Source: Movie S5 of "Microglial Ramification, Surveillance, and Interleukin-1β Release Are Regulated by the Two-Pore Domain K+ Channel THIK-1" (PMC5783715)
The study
The authors image and patch-clamp microglia in acute rodent hippocampal slices and in living mouse cortex, and test what the two-pore domain potassium channel THIK-1 does in them, using drugs and knockout mice.

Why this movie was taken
It compares undisturbed microglia, with no damage or added ATP, in hippocampal slices from a wild-type mouse (P27, top row, blue label) and a THIK-1 knockout mouse (P21, bottom row, orange label). Microglia express eGFP under the Iba1 promoter, shown in white. Each row has three views of one cell: left, maximum-intensity projection of a two-photon stack; middle, the same image binarized; right, a cumulative map where a pixel stays white once the cell has covered it. Graphs at far right (blue wild type, orange knockout) plot cumulative pixels surveyed and the surveillance index, meaning pixels gained plus lost between successive frames, normalized to the wild-type cell's mean. Stacks were taken every 60 s; printed clock in minutes, 0 to about 58. Scale bar 20 µm.

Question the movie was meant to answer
How do cell shape, process movement and area covered over time compare between microglia with and without THIK-1?

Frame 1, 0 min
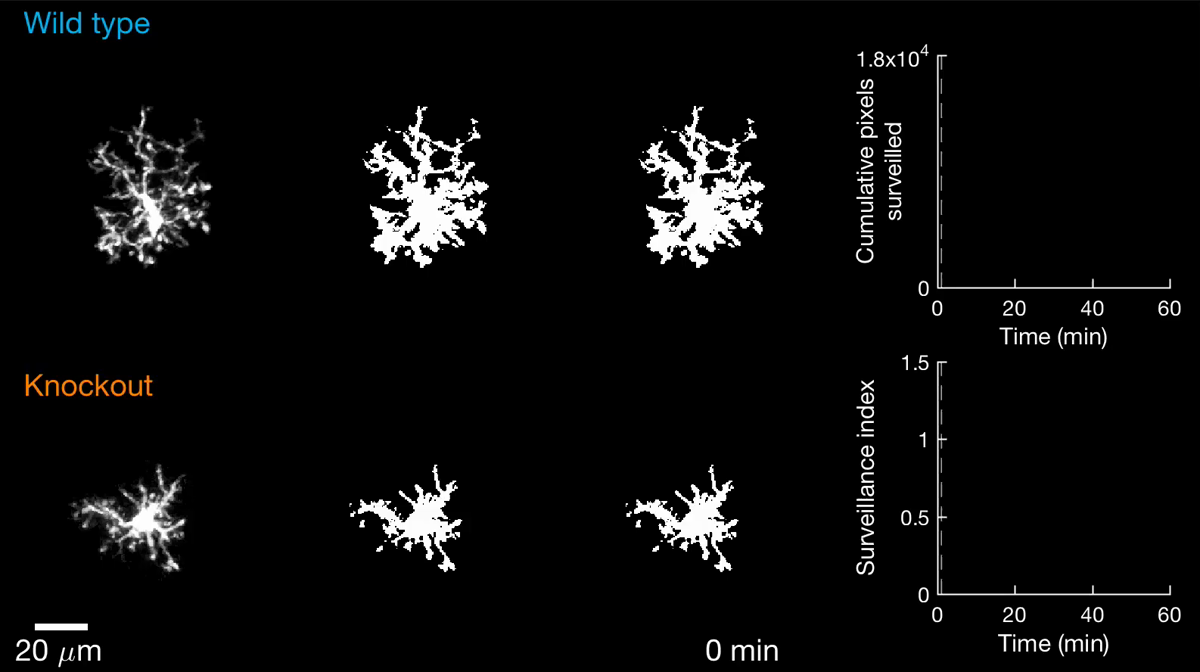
Microglia are the brain's resident immune cells, and at rest each keeps its soma largely in place while actin-driven processes extend and retract, sampling nearby synapses, neurons and vessels. THIK-1, a two-pore domain channel, is thought to provide a tonic potassium leak that holds the microglial membrane potential negative. The experiment asks whether that leak also supports branching and baseline surveillance. With no injury or added ATP, movement here should reflect ongoing patrol rather than P2Y12-guided chemotaxis toward a damage signal, although slicing itself can partly activate microglia.

Both cells start ramified, with eGFP filling a bright soma and thinner arms, so neither has rounded up into an amoeboid, reactive form. The wild-type microglion carries a dense arbor of repeatedly branching processes over roughly 45 by 60 µm, many ending in small bulbous tips. The knockout cell spans about 40 µm, with fewer, shorter, mostly unbranched arms and one longer, bushier arm on one side, so it contacts less tissue at any instant. That fits a role for THIK-1 in ramification, but this is one cell per genotype, at slightly different ages. Motility cannot yet be judged: the cumulative maps still equal the starting silhouettes.

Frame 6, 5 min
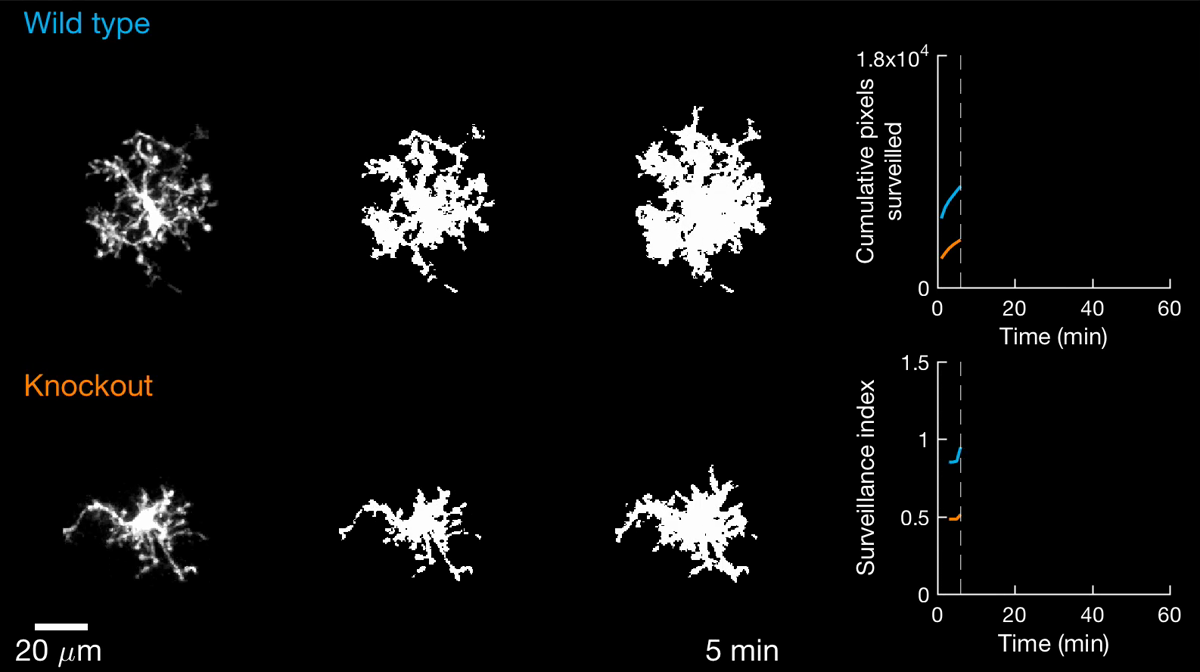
Both microglia are patrolling: their somata stay put while individual arms extend and retract within minutes, presumably through local actin assembly and disassembly. The wild-type cell withdraws its tallest process by roughly 7 µm in the first two minutes, then from 4 min sends a thin process out on the opposite side. Its separated tip is probably joined by a stalk too dim to register, though it could belong to a neighbour.

The knockout cell is also motile, so losing THIK-1 does not abolish process movement. It retracts an upper arm by about 6 µm, while its bushy side arm becomes a slender, longer process and a lower arm lengthens.

The wild-type cell adds more new territory (about 2,400 pixels versus 1,400), and its surveillance index is about 0.85–0.95 against 0.5. Yet the knockout started with under half the footprint. Relative to size its turnover is no lower, at about 40% of its footprint per minute against 30%, although thin, sparse arms expose more moving edge per area. So far, its deficit could come mainly from having fewer branches, not slower ones.

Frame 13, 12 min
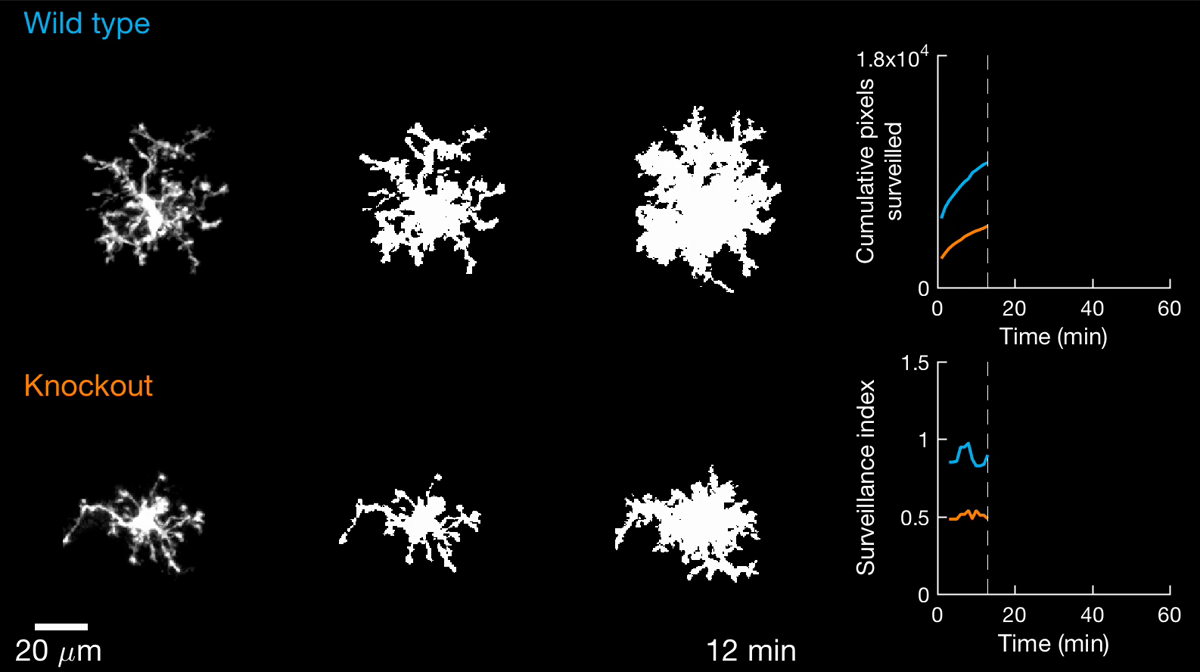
Both microglia are redistributing their arms rather than simply growing outward, so each increasingly resurveys tissue it has already touched. Their cumulative curves are bending over, while turnover holds roughly steady: the wild-type index rises briefly to about 0.97, then settles near 0.85–0.9, and the knockout stays near 0.5.

The wild-type cell raises a fine upper process at 6–7 min and loses it, together with its far process and separated tip, by 8 min. It then lengthens another process on the lower flank until about 11 min. Much of its dense arbor on one side thins into fewer, more distinct branches while processes elsewhere lengthen, presumably through local actin remodelling.

The knockout keeps its long lateral arm, pulls back the long lower one by 12 min, and from 10 min raises a thin, bulb-tipped process on the upper side. It can therefore still start, extend and withdraw arms.

Wild type adds about 1,800 pixels and knockout 1,100. Relative to starting footprint, the knockout has covered no less (about 2.1-fold versus 1.8-fold), which strengthens the case for a branching deficit in this pair.

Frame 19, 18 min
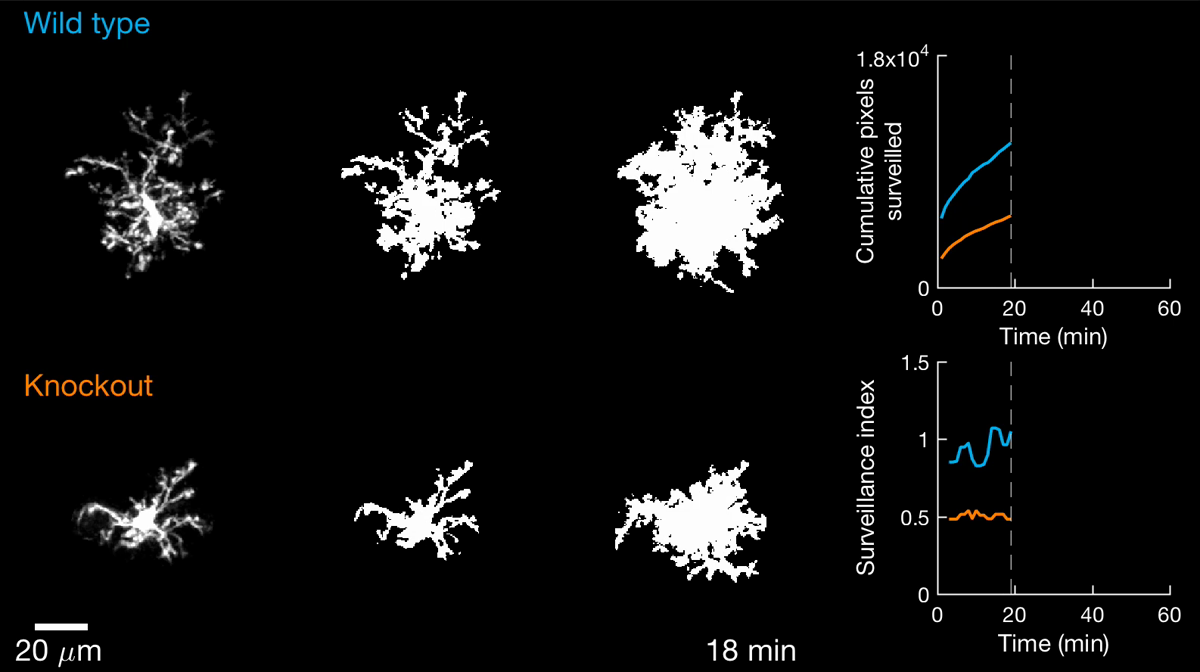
Both microglia are shifting patrol to new sectors, extending some arms while withdrawing others around a stationary soma. The wild-type cell pulls back a lower process by about 14 min, lengthens one lateral process from about 15 min, then by 17–18 min pushes a fine, branched upper process roughly 12 µm beyond its 12 min reach. Its surveillance index rises to about 1.05–1.1, dips, then recovers; the dimmer, fragmented image at 14 min may exaggerate the first peak.

The knockout loses its thin upper process and several short radial arms, and its long lateral arm shortens and curls. From about 15 min it sends a different arm up and outward on the opposite flank. Its index stays near 0.5, as if gains and losses draw on a smaller set of active tips.

Wild type adds about 1,500 pixels and knockout 750, but cumulative coverage is about 2.1 and 2.5 times starting area. The knockout still explores; its simpler arbor probably limits how much tissue it covers at once.

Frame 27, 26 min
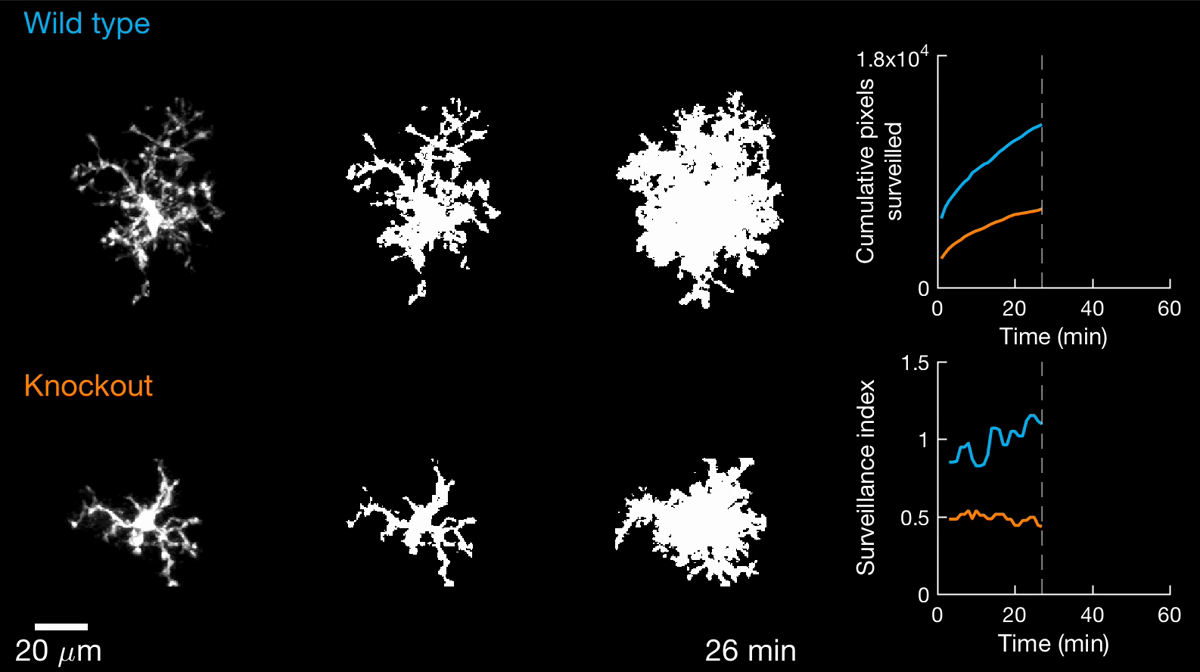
Both microglia keep rotating their patrol into different sectors, and both now mostly revisit ground: only about a sixth of the pixels that either cell newly occupies each minute have never been covered before. Beginning around 19 min, the wild-type cell pushes a lower process about 10 µm outward, and its tip then forks. At 22 min the tip is joined to the cell, but by 26 min the stalk is almost lost to view, which supports the earlier guess that separated tips can have dim, thin connections.

The knockout's oblique upper arm is longest at 20 min, shortens from about 21 and is only a stub by 26, while a branch beside it rises more steeply and a long lower arm extends by 25 min. New protrusion therefore still works without THIK-1. These arms are clipped at the analysed field's edge, so its coverage is underestimated.

Wild type adds about 1,400 pixels and knockout 550, about a quarter of the starting footprint in each. The surveillance index climbs to about 1.1–1.15 in wild type and slips to 0.45 in the knockout, a gap still roughly matching their starting footprints and probably reflecting the number of active branches.

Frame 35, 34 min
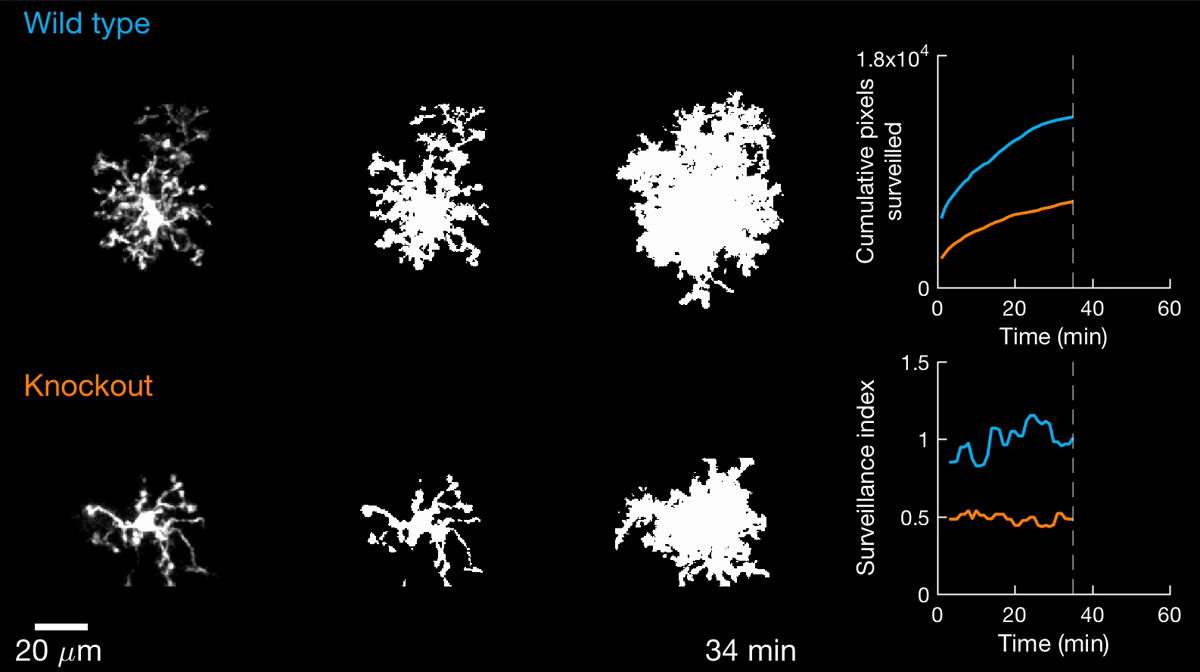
The wild-type microglion is now mostly reworking tissue it has already sampled: it adds only about 550 new pixels although its surveillance index, down from about 1.15, stays near 1. Its forked lower process is visibly joined to the cell at 27 min and gone by 28, a loss of roughly 10 µm in a single minute. Nearly every sector of the arbor changes unusually strongly in that same minute, so a small depth shift may have hidden part of the process. A long lateral arm also shortens, while many short, knob-tipped branches crowd around the soma. Turnover probably continues in these branches without extending the cell's reach.

The knockout collapses its tall upper arm by about 10 µm between 27 and 30 min but keeps its long lower arm out at the field's edge. From 30–31 min it sends a second thin lower arm and an oblique one outward, and from 32 min a new upright upper arm. Its index rises from about 0.44 to 0.5, and it gains about 600 pixels, matching wild type in absolute terms. The knockout's sparse arbor still samples less at once, but its arms can regrow rapidly without THIK-1.

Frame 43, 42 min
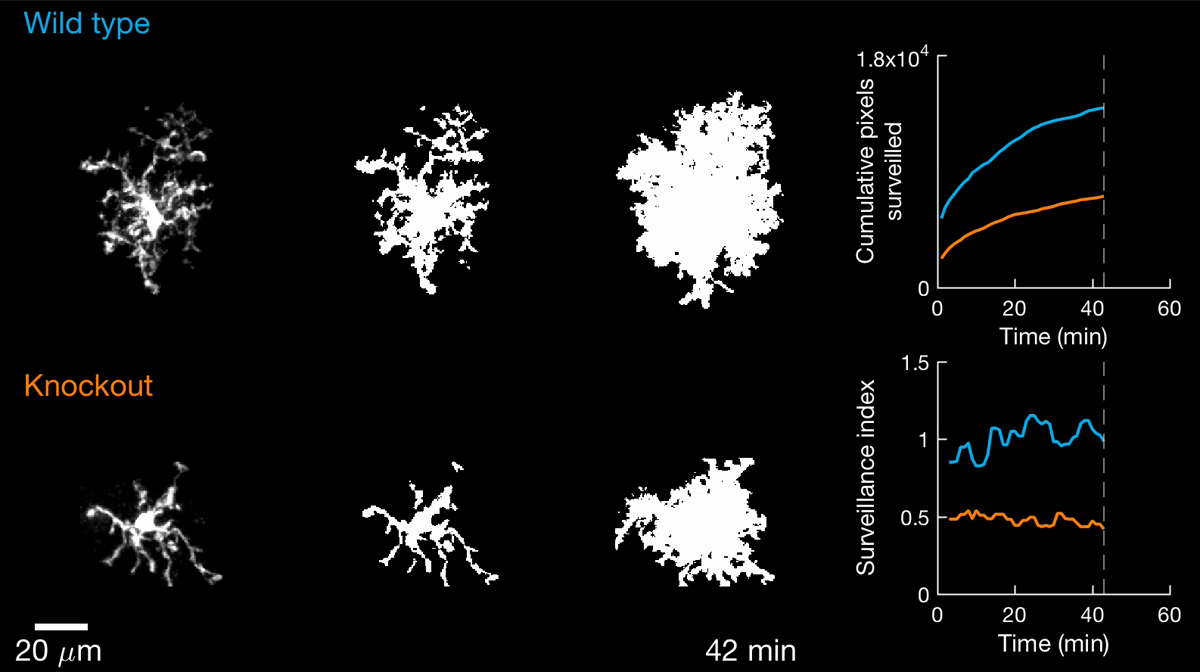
Both microglia keep turning over their arms, but much of the movement now re-enters tissue they have already sampled. The wild-type cell lengthens a lateral process by 35 min and holds it out, then regrows a lower process about 9 µm, bulb-tipped by 41 min, back into the sector its forked arm abandoned at 28 min. Its finer outer branches thin meanwhile. Such returns probably refresh contact with the same neurites and synapses. Its index peaks near 1.1 at about 38 min and falls back to 1, while it adds roughly 700 new pixels.

The knockout sends an upper arm outward from about 37 min; its tip sits on a thin stalk that is visible in eGFP at 38–41 min although the binary mask often drops it. It loses most of its side-facing arms on that flank, keeps its curled lateral arm, and carries several long, sparsely branched lower ones. It adds about 400 pixels as its index slips to 0.43, and its footprint is now about 15% smaller than at the start. Cumulative coverage is about 2.6 times starting area in wild type and 3.1 in the knockout, again pointing to fewer branches rather than immobile ones.

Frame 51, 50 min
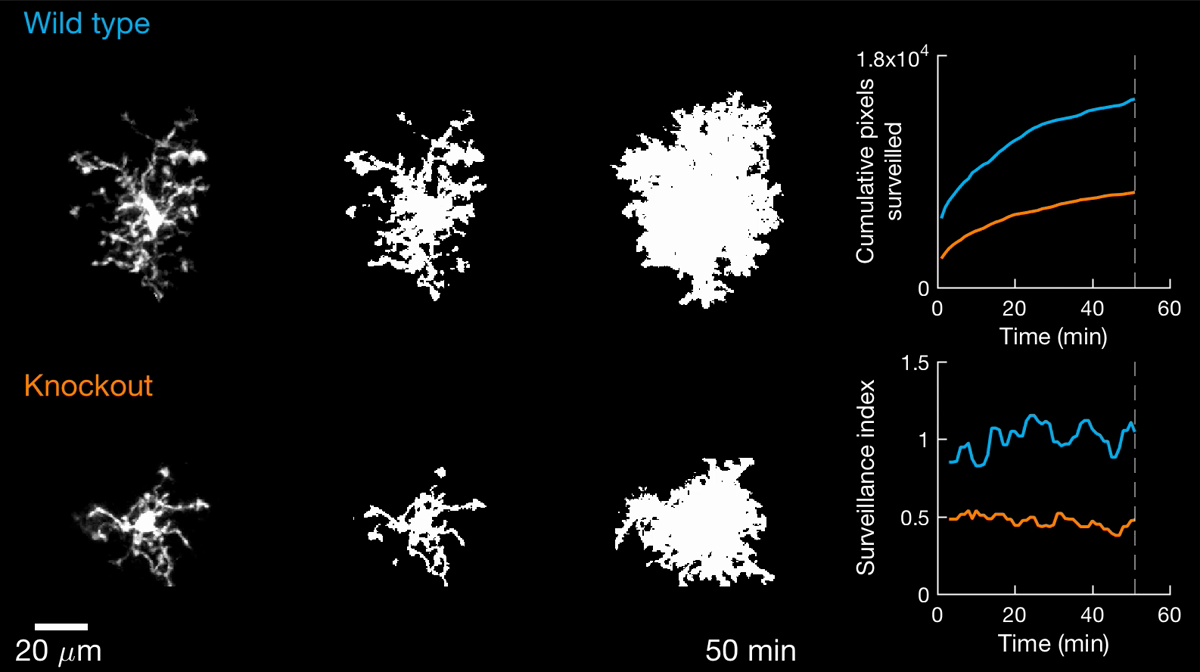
Both microglia pass through a brief lull in process turnover and then become more active, with little gain in reach. The wild-type index dips to about 0.9 near 45 min and recovers to 1.05–1.1, helped by an abrupt change across much of the arbor between 47 and 48 min that a small depth shift may have enlarged. A side branch, clear by 46 min, leaves only an apparently separate tip by 49, its stalk probably too dim to see. The lateral process shortens slightly and its end broadens, and at 48 min an upper process shows two swollen lobes in place of one. These swellings could be exploratory or contact structures, but no target is visible.

The knockout's upper tip is plainly joined to the cell by a thin stalk at 43–47 min. Its oblique lower arm loses about 7 µm between 42 and 43 min and keeps shortening, while the lower arm that reaches the field's edge persists, and the index falls to about 0.38. It then lengthens a lateral arm to about 23 µm and adds fine lower branches, lifting the index to 0.48. Turnover tracking the number of arms deployed supports the idea that a sparse arbor, not immobility, limits this cell.

Wild type adds about 650 pixels and the knockout 300, so most movement revisits known tissue.

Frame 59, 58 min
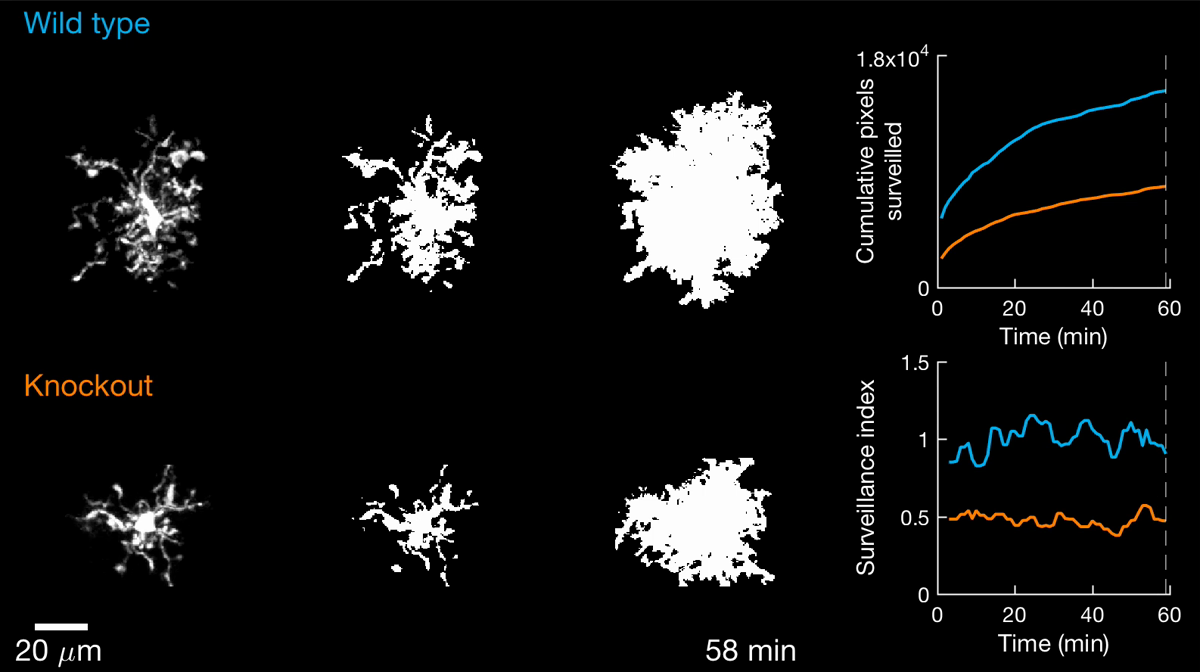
Both microglia end the hour still ramified and patrolling around fixed somata. The wild-type cell trades one sector for another: its lower process thins from about 51 min and is gone by 56 apart from small fragments, while an oblique process lengthens roughly 8 µm from 50 to 57 min and ends in a bulb. A side tip that looked separate is visibly joined by a stalk at 52 min, so it belongs to this cell. The index falls from 1.1 to about 0.9.

The knockout's lateral arm extends, hooks at 52–53 min, reaches about 26 µm at 54, then shortens. Its upper arm again meets the field's edge. The index peaks near 0.58, this cell's highest, before returning to 0.48; much of that peak comes from one minute, 51 to 52, but turnover stays above the earlier lull, so THIK-1 loss has not exhausted its protrusive machinery.

Final coverage is about 15,300 pixels in wild type and 7,800 in the knockout, or 2.9 and 3.5 times starting area. Absolute surveillance is roughly halved, probably because of simpler branching: turnover per visible tip is about the same in the two cells. Crowded wild-type branches merge in the mask, however, so this may hide some wild-type turnover, and one cell per genotype cannot separate branching from motility.

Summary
Microglia sample brain tissue by extending and retracting processes around a settled soma, presumably through local actin remodelling. THIK-1 sets their resting potential, near −40 mV, through a potassium leak (PMC8545484). Here both cells stay ramified and patrol for 58 min without visible soma migration.

At 0 min the wild-type cell has a dense, repeatedly branched arbor, while the knockout has a smaller, simpler one. Coverage grows fastest in the first 12 min, then slows as arms re-enter sampled tissue. The wild-type cell shifts between sectors: a forked lower process extends from about 19 min, is lost by 28, regrows from 35 to 41 and is gone again by 56. The knockout collapses its upper arm by 30 min, sends out slender arms from 30–31, goes through a lull near 45, then lengthens a lateral arm, its index peaking at about 0.58 near 53 min. Final coverage is about 15,300 pixels in wild type and 7,800 in the knockout.

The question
Partly answered. The knockout cell is smaller and less branched, with about half as many visible tips, and the closing frames give 49% less area covered and a 52% lower mean surveillance index. The index stays at about 0.38–0.58, against 0.83–1.15 in wild type, without overlap. Its arms still extend and retract, so THIK-1 is not required for process movement itself. Turnover per tip and per length of cell edge is about equal in the two cells, and coverage relative to starting footprint is 3.5-fold against 2.9-fold, suggesting that fewer branches explain much of the deficit. Merged wild-type branches and the knockout's clipped field limit that comparison. One cell per genotype, at different ages, cannot show that THIK-1 loss causes the difference.

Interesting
1. Each branch may remain nearly normally motile without THIK-1, which would then act mainly on branch number. Confidence is moderate for this pair and low for the genotype, because knockout microglia are described elsewhere as having fewer and also less motile processes (PMC7798195). In a companion movie, a cell given TPA, which blocks two-pore and also voltage-gated potassium channels (PMC8545484), loses most arms and about half its turnover within 20 min; yet optogenetic depolarization for 20 min barely changed shape or surveillance (PMC7798195). Tracking tips in 3D in many age-matched cells, with a selective THIK-1 blocker and voltage held steady, would separate branching, tip speed and potential.

2. The wild-type index fluctuates, with peaks near 24, 38 and 50 min. Surveillance may come in bouts, perhaps driven by calcium, whose spontaneous transients become rarer when THIK-1 is blocked (PMC8545484). Confidence is low: the peak near 50 min, like the knockout's near 53, leans on a single-minute jump that a depth shift could produce. Hour-long calcium imaging with focus-corrected morphology, with and without tetrodotoxin, would test this.

3. The wild-type lower process starts back, about 7 min after its loss, into the sector it left. A persistent branch base or a local attractant could guide it, or it could be chance. The return is clear, but its guidance is speculative. Comparing revisits with randomised directions, while labelling synapses and microglial actin, would help.

